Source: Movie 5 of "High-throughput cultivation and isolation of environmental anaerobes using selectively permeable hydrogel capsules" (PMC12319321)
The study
The authors use a microfluidic chip to trap single microbes in hydrogel capsules, which have a liquid core and a solid shell that keeps cells in but lets small molecules through. They incubate the capsules in medium without oxygen and test them as a way to cultivate and isolate anaerobes.

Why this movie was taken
It belongs to a set (Movies 2 to 6) of known laboratory strains, each encapsulated from a fresh pure culture, incubated in its own medium and imaged under a microscope. The available caption does not name the strain; Movie 3 is E. coli, but the strain here is unsure. The view is a single greyscale panel, apparently transmitted light, with no fluorescent marker visible. Capsules are typically 30–40 µm across. No clock or scale bar is printed; incubation time and frame interval are not given. The paper does not identify the smaller round object within the outline.

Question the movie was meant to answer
How are the cells arranged inside the capsule, and what, if anything, do they do during the clip?

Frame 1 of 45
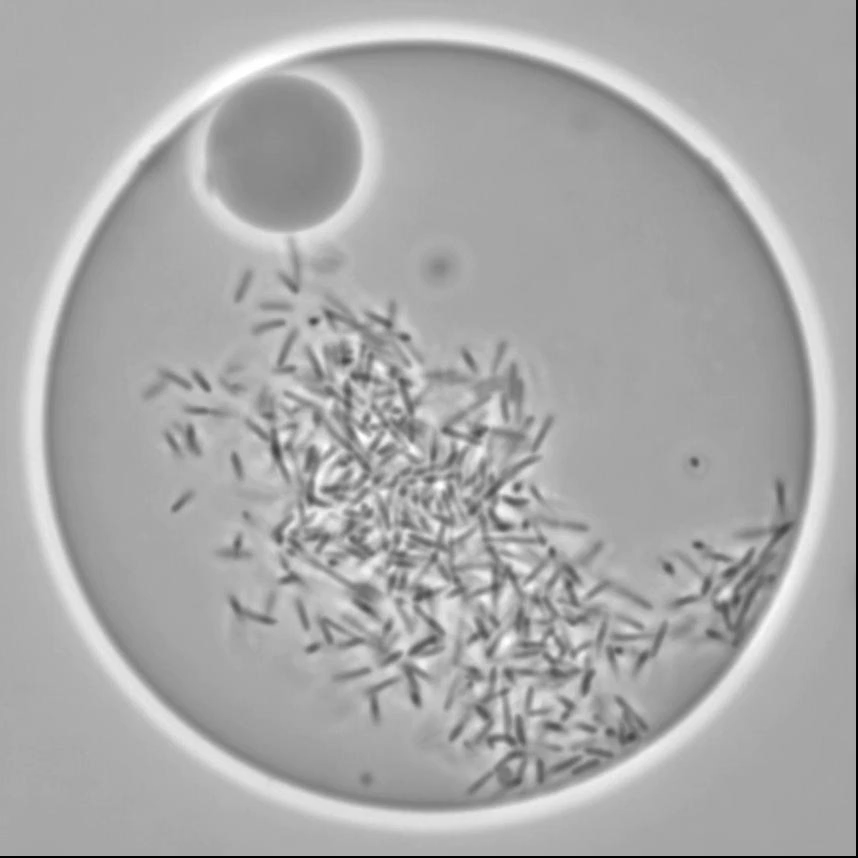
A clonal bacterial population, probably, is being held inside a hydrogel capsule, whose shell should let nutrients, waste products and signals through while keeping the cells in. In this method, one or a few trapped founders divide in the liquid core until their descendants form a microcolony. The several hundred rods here fit that history, although growth itself is not shown. Taking the typical capsule width, each rod would be roughly 1–2 µm long. Some longer ones may be pairs that have not yet separated, and the dark dots among them are probably rods seen end-on.

The cells have not filled the space. Most form a loose, off-centre mass running toward the capsule edge, with a smaller group against the wall nearby, only about half a rod length from the mass at the closest point, and a few strays. Rods lie at all angles rather than in chains or aligned sheets, and some are out of focus, so the mass has depth. Such clustering could reflect settling, weak cell-to-cell adhesion, or a shared matrix; none can be separated yet. No rods are evident within the smaller round body; it could be a droplet or another phase, but its identity is unknown.

The coming frames can test whether these cells swim, jiggle by Brownian motion, or are held in place. One still cannot show viability or motility.

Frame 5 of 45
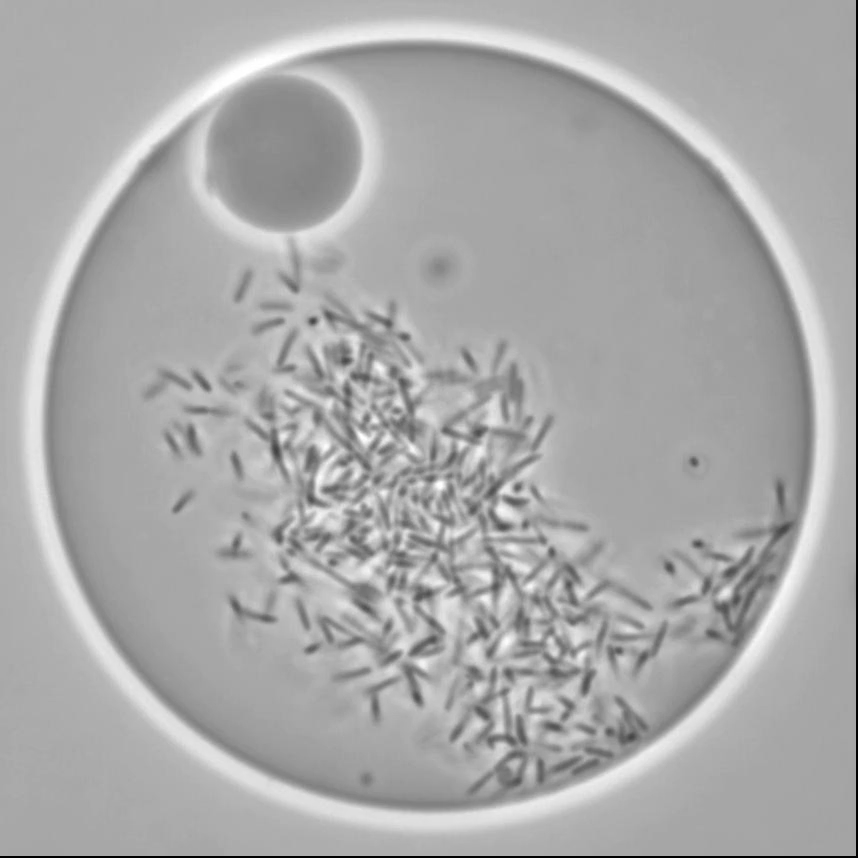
The population holds its arrangement over these frames while individual rods quiver: no rod swims, tumbles or changes neighbours, but the cells shift slightly about their places while the capsule edge does not. Most shifts are only about 0.01 µm, near the limit of detection; a few loosely held rods slip by nearly 0.1 µm or tilt by several degrees, taking the typical capsule width. This looks like restrained thermal motion. In thin, watery medium, a free rod this small would normally drift by a good part of its length and turn within about a second, even if dead.

The cells are therefore probably held by the capsule's inner surface, a soft gel or secreted polymer, or slowed by a very viscous core. Adhesion between cells alone would not steady the strays, and simple settling would not explain rods staying upright. No frame interval is given, but the clocks printed on other movies of this set run at about 0.10–0.23 s per frame; at such rates the stillness is already meaningful. It does not show that the cells are dead or unable to swim.

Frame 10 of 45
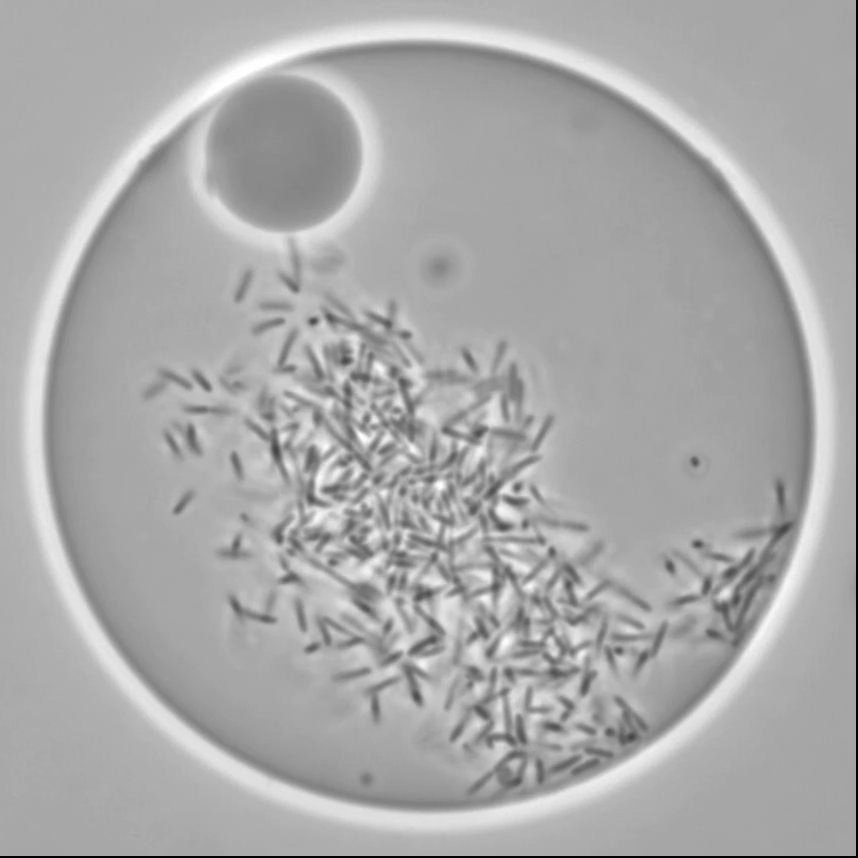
The rods keep quivering in place: none swims, lengthens or divides, and even the strays at the edge of the mass stay within a small fraction of their length. A few loosely packed rods slide sideways by about 0.1 µm without leaving their neighbours. The lone dot in the otherwise empty part of the capsule, perhaps an end-on rod or debris, also wobbles by about 0.05 µm, a fraction of its own width, while fainter out-of-focus specks elsewhere hardly move. Its wobble is real but tightly limited.

Random thermal displacement should accumulate over time, yet typical shifts here are no larger than over the previous few frames. That strengthens the idea that the cells are held or strongly slowed. The open packing, with rods at many angles and visible gaps, also stays fixed, as a soft matrix or gel could allow, but no matrix is visible. The lack of elongation probably means only that this interval is short compared with a division cycle; it does not separate slow growth from dormancy or death.

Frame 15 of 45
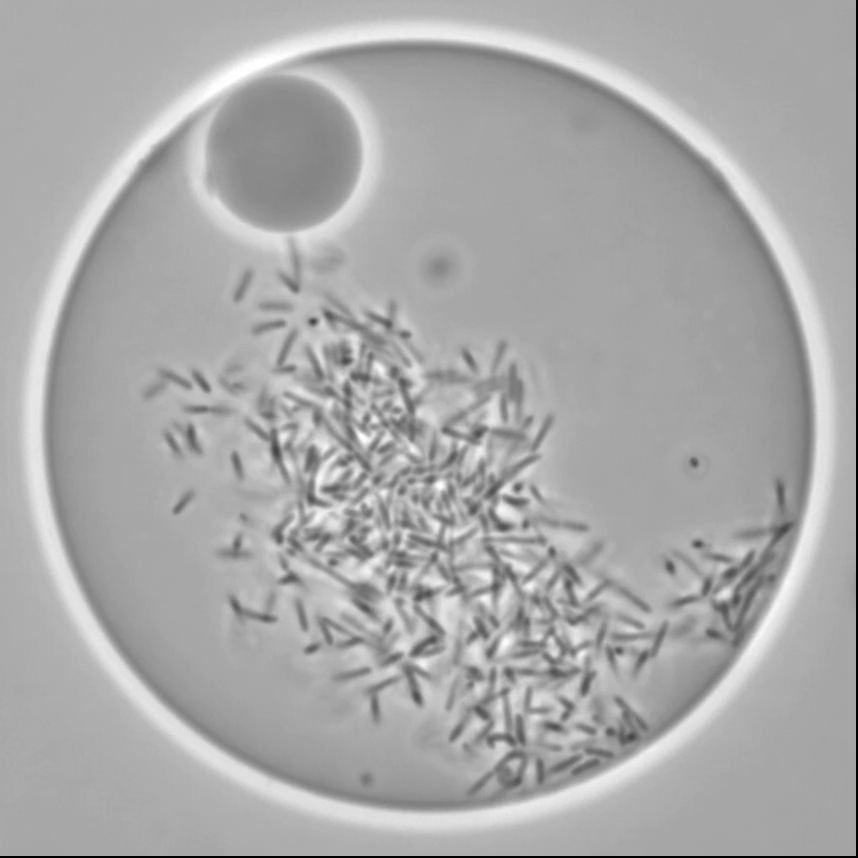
The population again keeps its places while single rods wobble. Near the top of the mass, one rod lying beside open space swings its free end by about 0.1 µm, turning about 5°, while the rods around it barely shift. Such rocking suggests a cell held more firmly at one point than along its whole length, though this is a guess.

The spacing between groups adds a little to the earlier reading. The main mass, the smaller group at the wall and the scattered strays all keep their distances from one another and from the capsule edge. Rods stuck only to each other could still drift or turn together as a raft, but no such shared motion appears; the small shifts point in different directions from cell to cell. The cells are therefore probably fixed loosely relative to the capsule itself, through its inner surface or a gel-like core, or slowed by a very viscous one. No current carries the strays along either. Stillness still cannot tell living cells from dead ones, or non-motile cells from restrained ones.

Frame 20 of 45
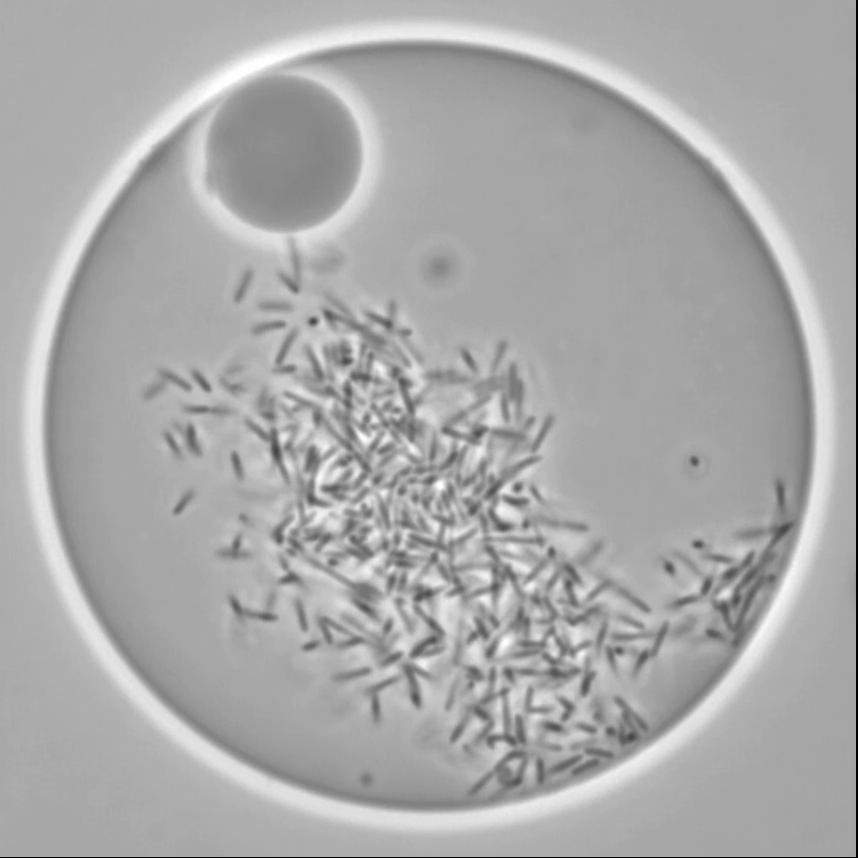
A few rods move more clearly now, while the population as a whole stays put. One short rod at the free margin of the mass slips by about 0.15 µm and turns about 4°, then remains nearby; it neither swims off nor joins a new neighbour. The rest quiver by far less, and none lengthens or divides.

Depth adds one point. Nearly all rods keep their sharpness, so cells are not visibly sinking or rising as a group. One dark, probably end-on rod beside open core pales as it shifts, as if tipping slightly. Settling may have helped gather the mass earlier, but it is not reshaping it now. Some core-shell capsules in other work have a dextran core (9% in PMC13440202), and dense polymer would slow cells without any adhesion. Yet in other movies of this set, including E. coli in Movie 3, loose cells travel widely within seconds, so a stiffly viscous core is not a general feature of these capsules, though conditions here could differ. A viscous core should let the strays wander further with time, whereas attachment or a gel should keep each rod near its own place.

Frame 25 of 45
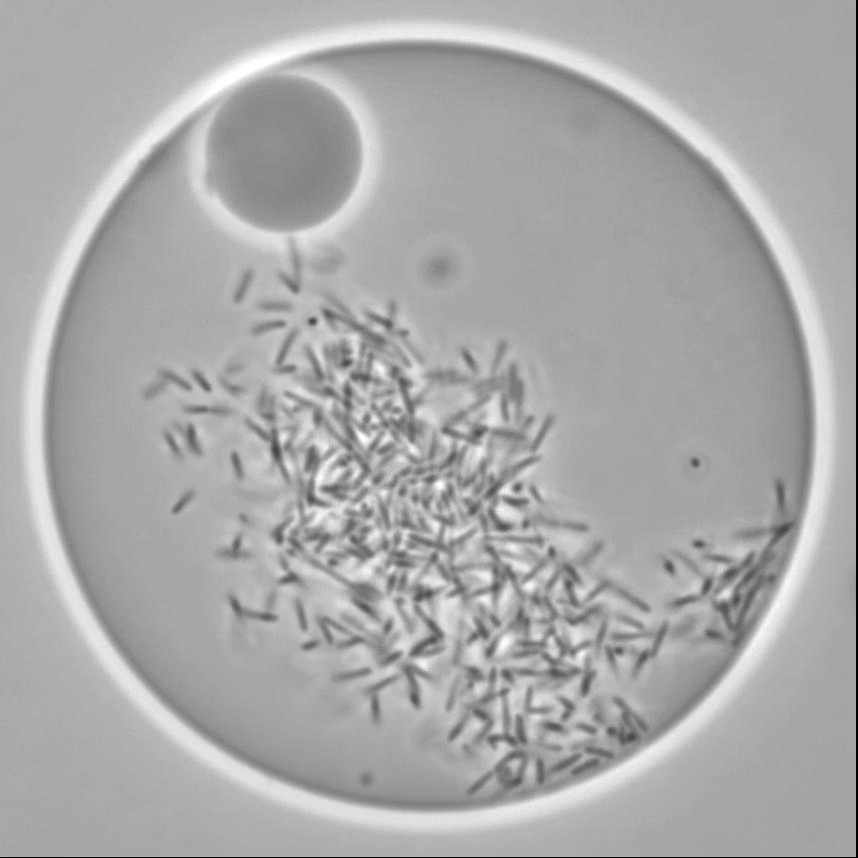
The population is still held in place, with the same restrained jiggle: one rod within a crossed group turns about 8° and shifts about 0.1 µm, others move less, and none swims, lengthens or divides. Rod positions have spread a little since the start, but the spread grows ever more slowly, unlike free diffusion through a fluid that is merely viscous.

A rough scale helps. In water, a free rod of this size would typically diffuse about half a micrometre or more in a second, somewhat less near a wall. The clocks on other movies of this set imply that 25 frames would last about 2–6 seconds. Over this span the typical rod here has moved only about 0.02 µm and the most mobile tenth about 0.1 µm. Even at 5 milliseconds per frame, free rods should have wandered further, roughly 0.2 µm or more. Restraint by attachment or a gel, or very strong slowing, is therefore the likelier reading at any ordinary frame rate. Whether the cells are alive stays open.

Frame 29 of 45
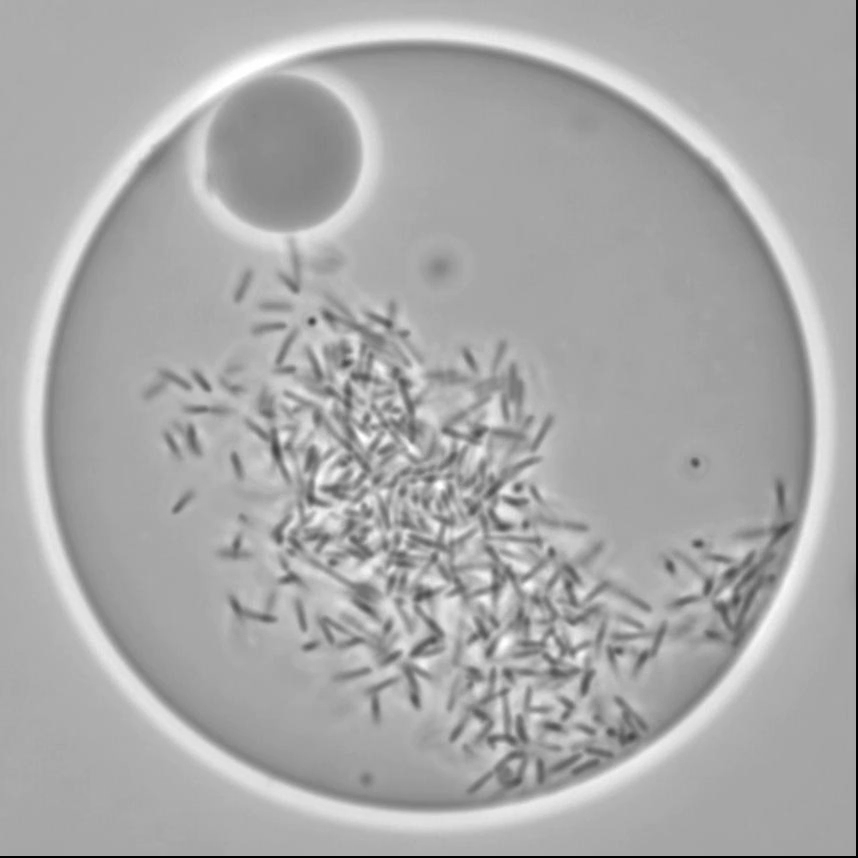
Individual rods shift within a fixed colony: one in the mass moves about 0.15 µm, and the rocking rod at the top swings its end by about 0.1 µm more, yet no rod swims, lengthens or divides.

The crowded centre is a useful place to look for growth. In a packed microcolony, elongating cells push on their neighbours, so even small lengthening can add up to outward displacement or buckling. Here the shifts point in no common direction and the mass does not expand, so no growth-driven pushing can be detected. Since bacterial doubling usually takes tens of minutes or longer, this probably means only that the interval is short, not that growth has stopped.

Crowded and isolated rods are restrained to a similar degree; isolated ones move no more freely. That argues against crowding alone as the restraint. Attachment, a gel or very strong viscous slowing remain possible.

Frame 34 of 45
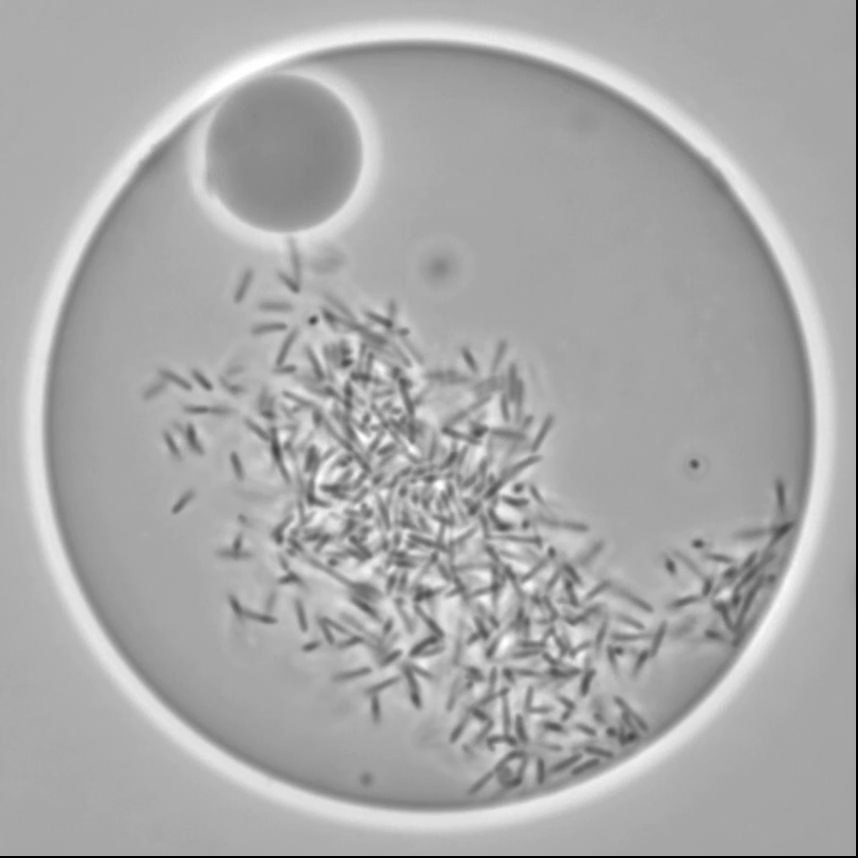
The lone dot now makes its clearest excursion: it drifts about 0.1 µm, roughly a fifth of its width, and is already moving back by the end of the interval. A rod in the wall group slips by a similar distance, while the arrangement of the mass, wall group and strays holds. No rod swims, lengthens or divides.

The loosely placed rods add one point about motility. In other bacteria, a cell stuck at one end or by a flagellum often pivots or spins while its motors run. Here fringe rods rock by only a few degrees, with no sweeping pivot or rotation. Small, irregular rocking is what thermal jostling of a held cell would produce, so it is no sign of working motors. That fits non-motile or inactive cells, or rods held by a surface or gel at several points. Nor does even a small motile minority show itself by crossing the open part of the core. Viability remains open.

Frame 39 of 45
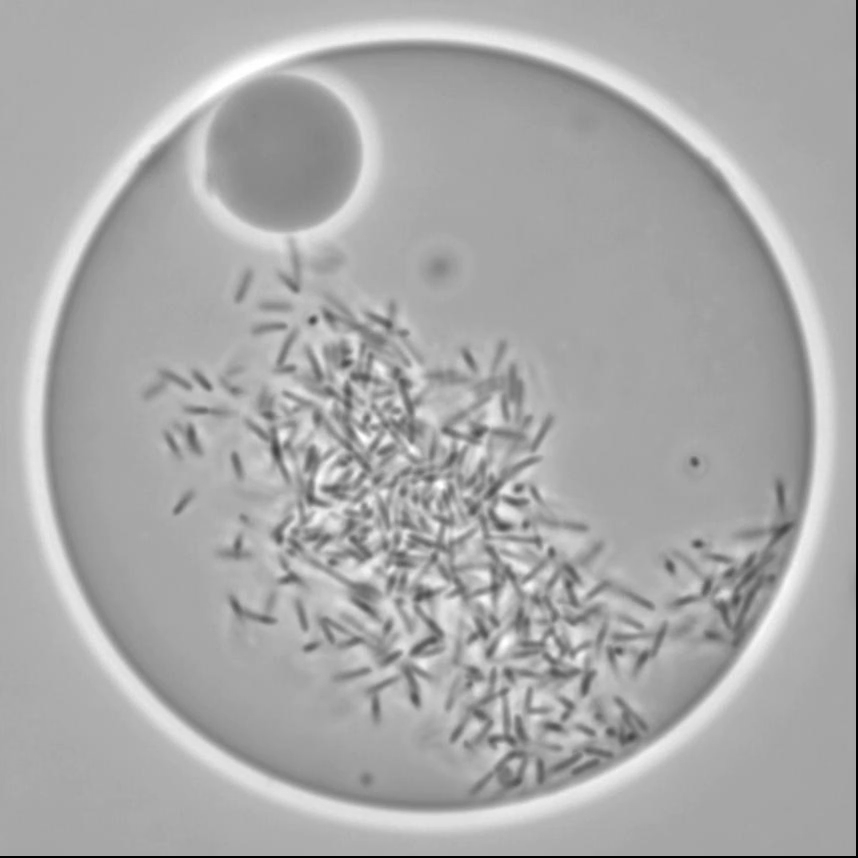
The lone dot returns to where it started, as a particle held by a soft tether or trapped in a loose mesh would; by the end of this interval it lies within a few hundredths of a micrometre of its first position. Rods in the mass behave similarly, with a few blurred ones shifting by about 0.15 µm and most by far less. None swims, lengthens or divides.

The colony otherwise keeps its form. Several rods at the margin of the mass lie beside open core, yet none detaches or joins during this interval. Any exchange between the cluster and free cells is therefore absent or too slow to see here, as expected if the cells are attached or embedded in a gel. Return to a home position favours such elastic holding over a simply viscous fluid, but one dot is thin evidence, and random wandering can also double back. Living cells that are restrained or non-motile still cannot be separated from dormant or dead ones.

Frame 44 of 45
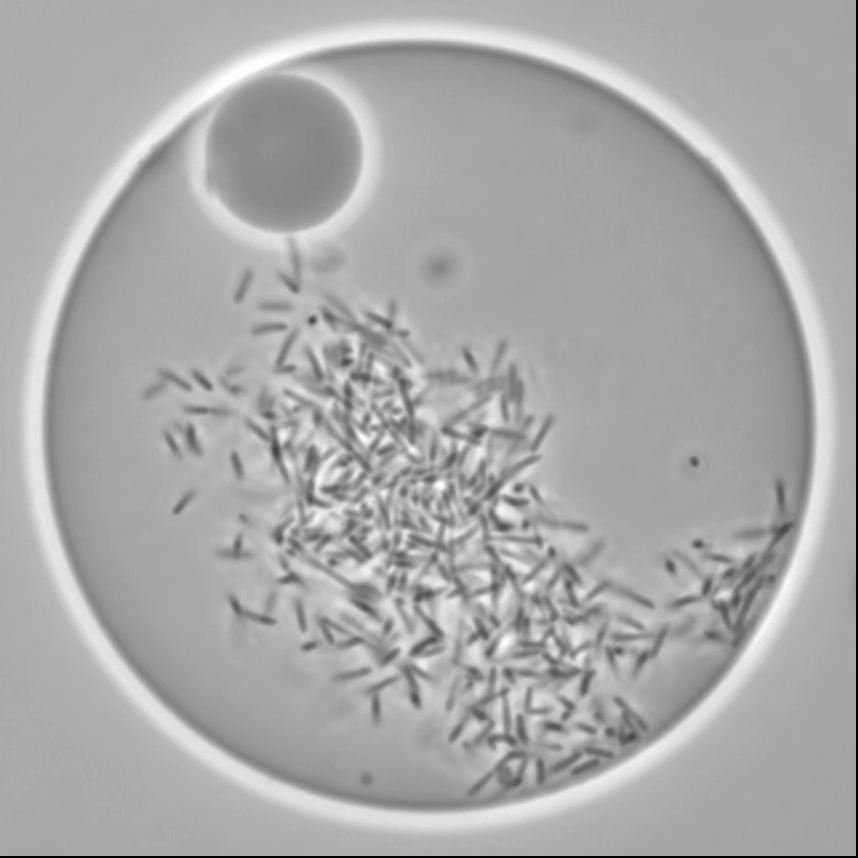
The population ends much as it began, with rods still jiggling about fixed places: in this interval one rod in the mass tilts about 8° while shifting by about 0.1 µm, but none swims, lengthens or divides. Since the start of the clip, the typical rod has moved only about 0.02 µm and the most mobile by about 0.2 µm, a small fraction of a cell length. Displacement rises at first, then levels toward a limit, and there is no common drift. In other work, bacteria stuck to glass by flexible tethers show similar confined Brownian motion, with amplitudes mostly below 0.1 µm (PMC5491521).

If the cell-free round body were a small, displaced core, the rods could be lying in shell gel, which would explain their restraint. This is only a guess, and cells move freely inside the outlines of other capsules in this set. Bacteria growing inside gels form dense colonies, rounder in tighter gels (PMC12152833), so the open scatter here fits that poorly and better suits cells that once spread in fluid, then settled, attached or became embedded. Viability and motility stay unresolved.

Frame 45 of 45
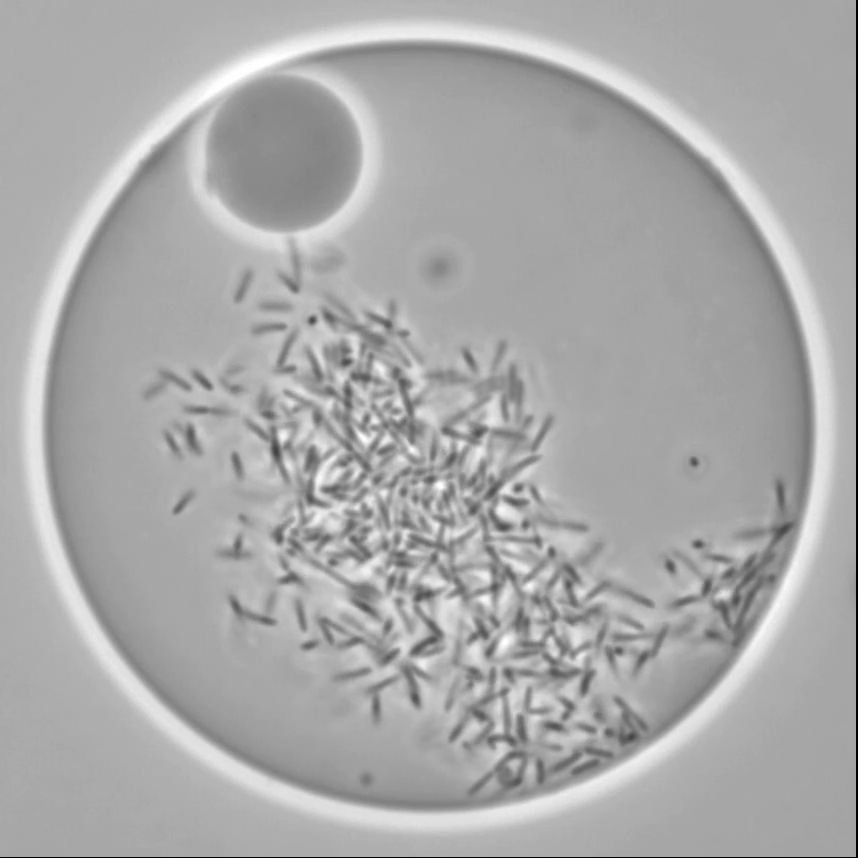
The population makes almost no move in this last step: crossed rods in the dense centre keep their contacts, and the strays and the group at the wall keep their places, with at most a faint quiver. One more frame adds almost nothing to the case for restraint, and there is still no sign of swimming, growth or division.

The movie's answer is therefore mainly about arrangement. Several hundred rods, probably the descendants of one or a few trapped founders, remain inside the capsule as an open, off-centre colony of loosely held, slightly jiggling cells, with a smaller group at the wall. Their number points to growth before filming, since single-cell loading would not supply so many, but the clip does not show that growth. The wall group comes within about half a rod length of the main mass, so it may simply be the edge of one colony; a second founder is possible but not indicated. What holds the cells, and whether they are alive, would need a known frame interval, longer imaging or a viability stain.

